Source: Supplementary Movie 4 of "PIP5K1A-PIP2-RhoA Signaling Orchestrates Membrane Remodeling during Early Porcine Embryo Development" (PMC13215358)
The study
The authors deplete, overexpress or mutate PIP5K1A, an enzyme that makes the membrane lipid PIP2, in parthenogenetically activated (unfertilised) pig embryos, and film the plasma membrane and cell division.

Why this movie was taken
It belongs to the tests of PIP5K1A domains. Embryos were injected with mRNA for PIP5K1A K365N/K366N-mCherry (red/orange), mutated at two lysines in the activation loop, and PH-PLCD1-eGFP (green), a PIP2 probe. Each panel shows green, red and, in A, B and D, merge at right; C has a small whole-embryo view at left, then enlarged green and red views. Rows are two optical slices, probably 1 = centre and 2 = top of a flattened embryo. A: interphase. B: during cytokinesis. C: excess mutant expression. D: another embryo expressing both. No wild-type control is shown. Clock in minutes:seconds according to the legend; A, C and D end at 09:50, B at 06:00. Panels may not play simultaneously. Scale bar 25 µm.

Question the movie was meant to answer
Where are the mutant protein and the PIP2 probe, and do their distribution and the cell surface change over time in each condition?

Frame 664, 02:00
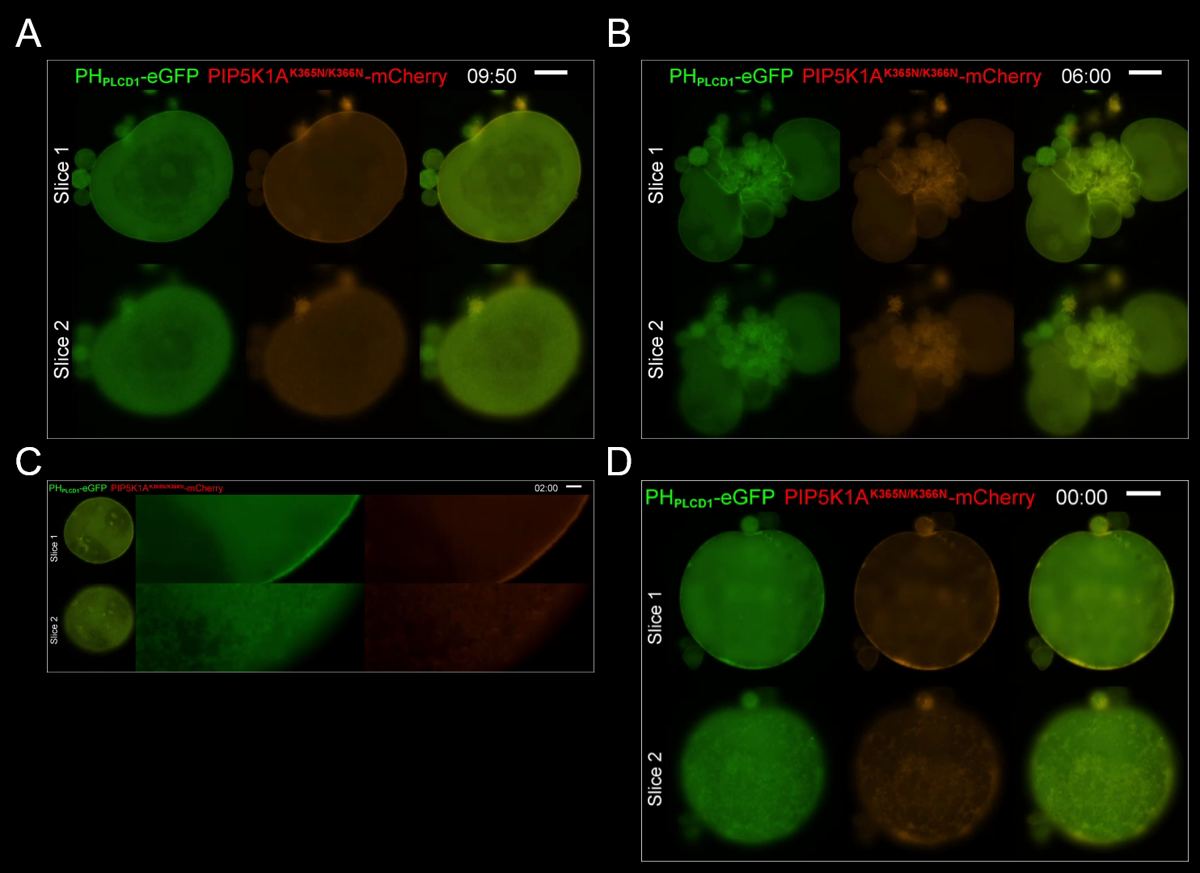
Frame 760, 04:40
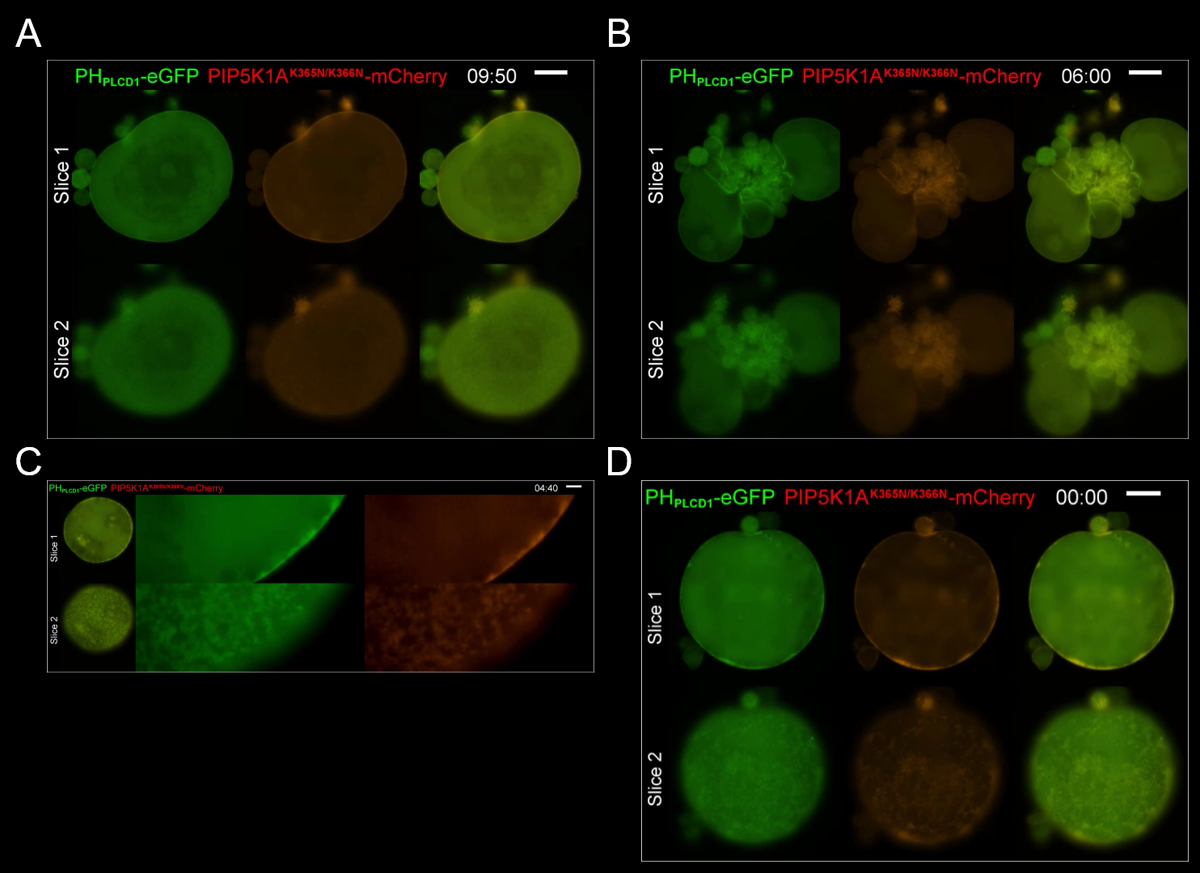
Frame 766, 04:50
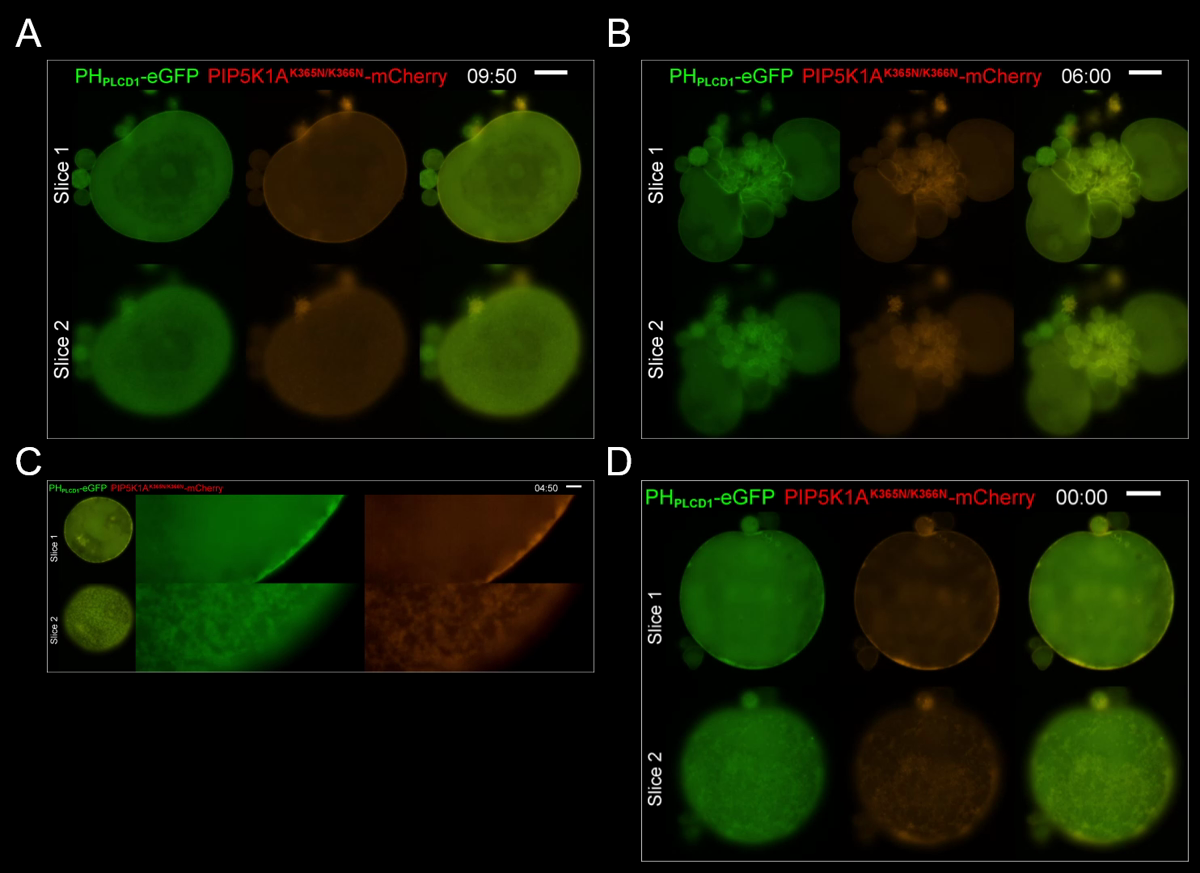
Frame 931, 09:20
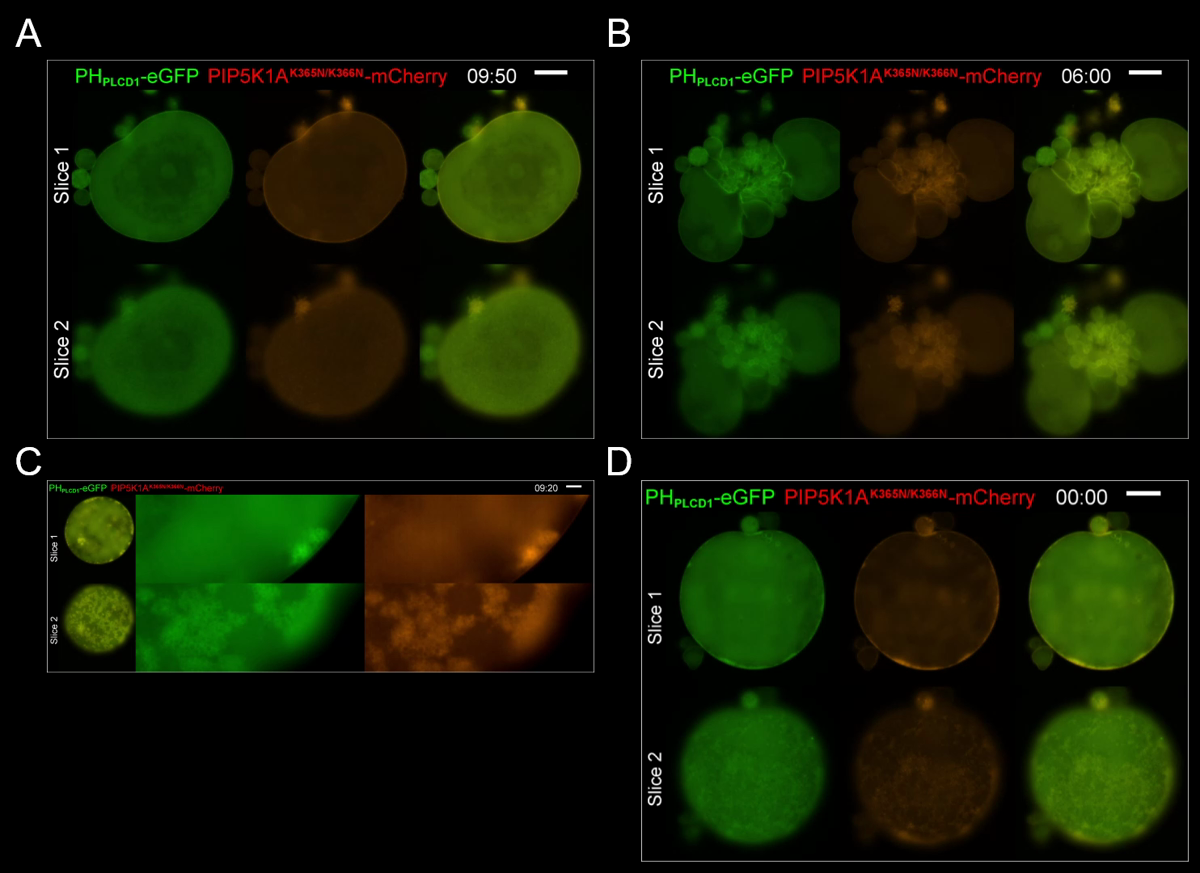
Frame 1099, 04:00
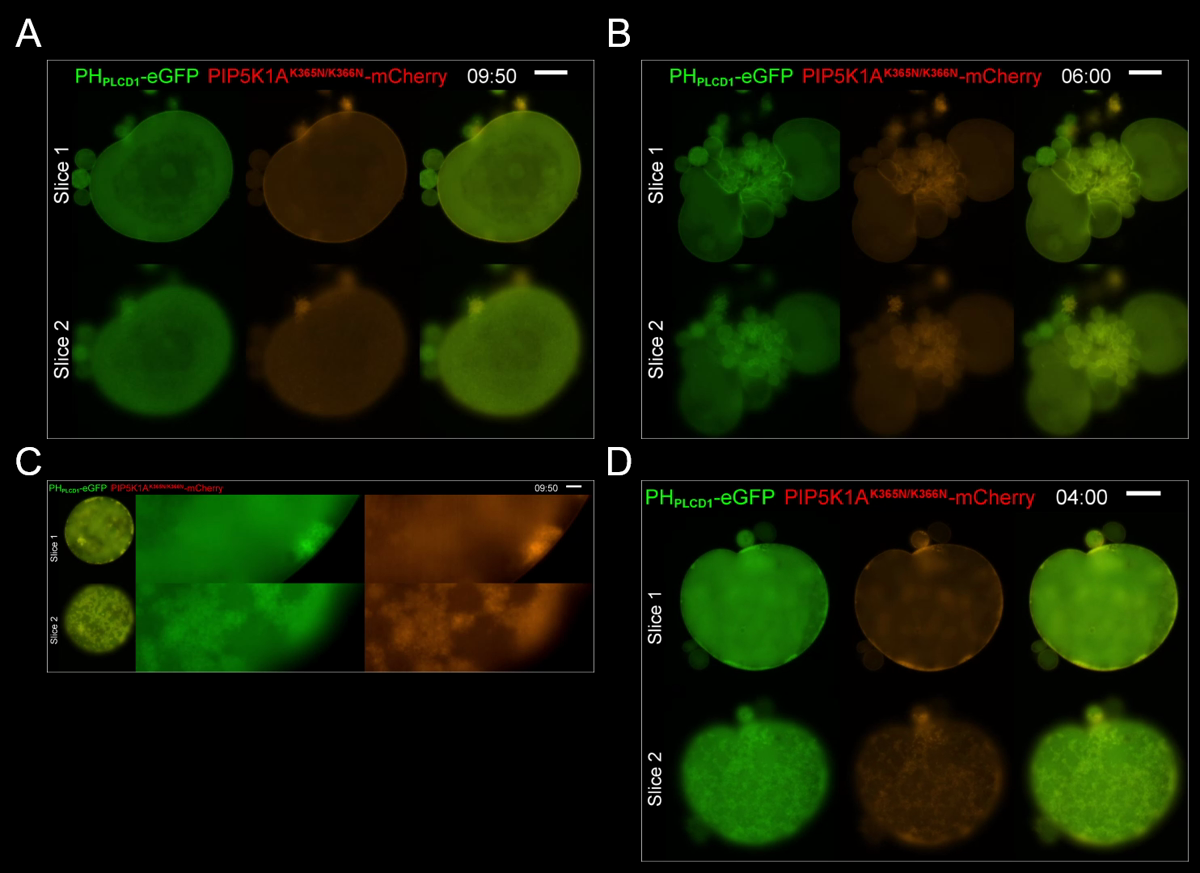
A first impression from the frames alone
A smooth membrane breaks into beads, then a fine meshwork, then a few large shared mutant and PIP2-probe islands, without division. Seen: the even rim becomes beaded. By about 07:10 the beads have collected into two bright patches, which fuse into one by about 08:40 while the rim on either side becomes faint. Over the upper surface, fine grain coarsens into islands separated by areas poor in both proteins. The pattern persists longer as the islands grow. Inference: this looks like self-organised coarsening, in which patches capture membrane, lipid and kinase from their surroundings. It starts only after mutant signal has risen, so a threshold dose is possible. Stacked membrane, a PIP2 and actin feedback, or probe crowding could each cause it. It is notable because the kinase carries mutations expected to weaken membrane binding.

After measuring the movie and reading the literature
Membrane beads in pig embryos merge into islands
In one pig embryo making a mutant lipid kinase, the even membrane signal broke into small beads that slid together and merged into a few large patches also marked by a PIP2 probe; the authors already describe and plot this, and its cause is untested.

The cause could not be tested. These files hold no neutral membrane marker, no actin label with the mutant, no actin inhibitor and no matched tag-only or wild-type dose for panel C.

What is seen is real, in 1 embryo. In S4C an even membrane becomes beaded from about 02:50, beads gather into two or three patches by 07:10-07:50, and these become one body by 08:40-09:50. On the one rim segment filmed, variation of mutant signal rises about fourfold. After 05:00 the rim between patches loses signal in both colours while the cytoplasm brightens. A kymograph shows beads moving in from both sides and merging. On the upper surface the grain roughly doubles in half-width, both channels stay correlated at 0.76-0.90, and the pattern lasts longer. Refocus-like steps do not explain a smooth trend seen in both slices.

Some measurements go the other way. The whole-embryo inset shows no widening. Area-weighted domain size is not monotone, green relative contrast is flat, and dark top areas do not dim.

Does it repeat? Patch formation is seen in 4 of 7 mutant embryos filmed (S4C, S4D, S5A, S5B), but enlargement is measured only in S4C. In S4D the grain condenses into narrower patches. S5A looks very similar by eye and has no PIP2 probe, so that probe is not required; its contrast rises and then falls. One embryo with high actin probe and no exogenous kinase (S1Bc) makes a finer shared PIP2/actin network whose width does not grow, while one low-dose embryo (S1Ba) stays nearly even. Wild-type kinase in S3D makes differently shaped clumps. Actin-linked cluster merging is my leading inference at about 50%, resting on resemblance. Folded or internalised membrane may be part of it, and kinase-PIP2 feedback, known on supported membranes, stays open. A dose threshold cannot be read from one embryo in which dose and time rise together.

The finding belongs to the source paper: text and legend describe it, Fig. 8G prints this field before and after, and Fig. 8H plots the size increase. Fig. 8D also reports the mutant on the membrane at about wild-type level, which removes much of the surprise. What I add is descriptive: sideways merging, flank depletion and persistence.

The fivefold rise of deep mutant signal suggests the clock may be hours:minutes; that is an inference, and the legend says minutes:seconds.

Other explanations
These overlap and need not sum to 1.
1. Kinase-PIP2 feedback or kinase self-association (about 25%). For: wild-type PIP5K dimerises, has positive feedback and stabilises PIP2 patterns on supported membranes (PMC9470164). Against: the source calls the mutant catalytically impaired; whole beads travel. Test, a catalytically dead kinase at matched dose, absent.
2. Stacked or internalised membrane, so brightness reports more membrane and not more PIP2 (about 45%, compatible with the best explanation). For: thick patches beneath the outline; authors describe bubbles moving inward. Test, a neutral membrane marker, absent.
3. PIP2-probe crowding as a necessary cause (about 5%). Against: 1 embryo, S5A, forms islands without that probe. mCherry-tag aggregation is not excluded.
4. Focus or surface movement (under 5%). Refocus-like steps exist; the trend is continuous and present in both slices. No z-stack is available.
5. Stress from flattening, light or ageing (about 10-15%). Low-dose S1Ba (1 embryo) stays even; no matched untreated embryo.
Time scale: the clock may be hours:minutes. Deep mutant red rises fivefold (19 to 97) and S4B completes an abnormal division between 03:20 and 06:00. Inference only; the legend and Fig. 8H say minutes.

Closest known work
PMC13215358 (source; passages and Figs 1, 5, 8 opened): nearest. Same embryo, same event, same size increase. Left as new: only the descriptive time course on one rim (sideways merging, flank depletion) and rising persistence.
PMC9470164 (opened, passages): nearest outside paper. PIP5K dimerisation strengthens feedback and stabilises PIP2 patterns on supported bilayers. Same: kinase/PIP2 patterning. Different: purified PIP5KB, opposing phosphatase, no cell, no actin, not this mutant.
PMC9477739 (opened, passages): actin-rich cortical condensates in C. elegans oocytes that keep a steady size distribution and do not coarsen; a contrast.
PMC11405805 (not opened, abstract only): PIP5K positive feedback by product recognition.
Liu et al. 2016, activation loop as membrane sensor (not opened; title in a reference list).

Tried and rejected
First crops missed most of slice 1; redone in checks. A check intensities came from a misaligned crop and serve only for duplicate frames and steps. Spectral wavelength was noisy: 17 to 26 px, high at the start (22-25), lowest at 02:30 (17-18), then rising. The inset showed no half-width rise, perhaps because it is about 69 px across and a merge; it remains a result against. Boxes for S4D and S1B in a check were wrong; a check replaces them. S4D: half-width fell (0.046 to 0.030) and bright objects rose from 7 to 25, so it shows condensation, not enlargement; its green contrast was nearly flat (0.035 to 0.044, then 0.037). S5A contrast rose (0.162 to 0.243) then fell to 0.196, and its island growth was judged by eye. The rim circle fit gave no usable scale, so no micrometre sizes are given. Probe crowding was rejected as necessary on 1 embryo (S5A).

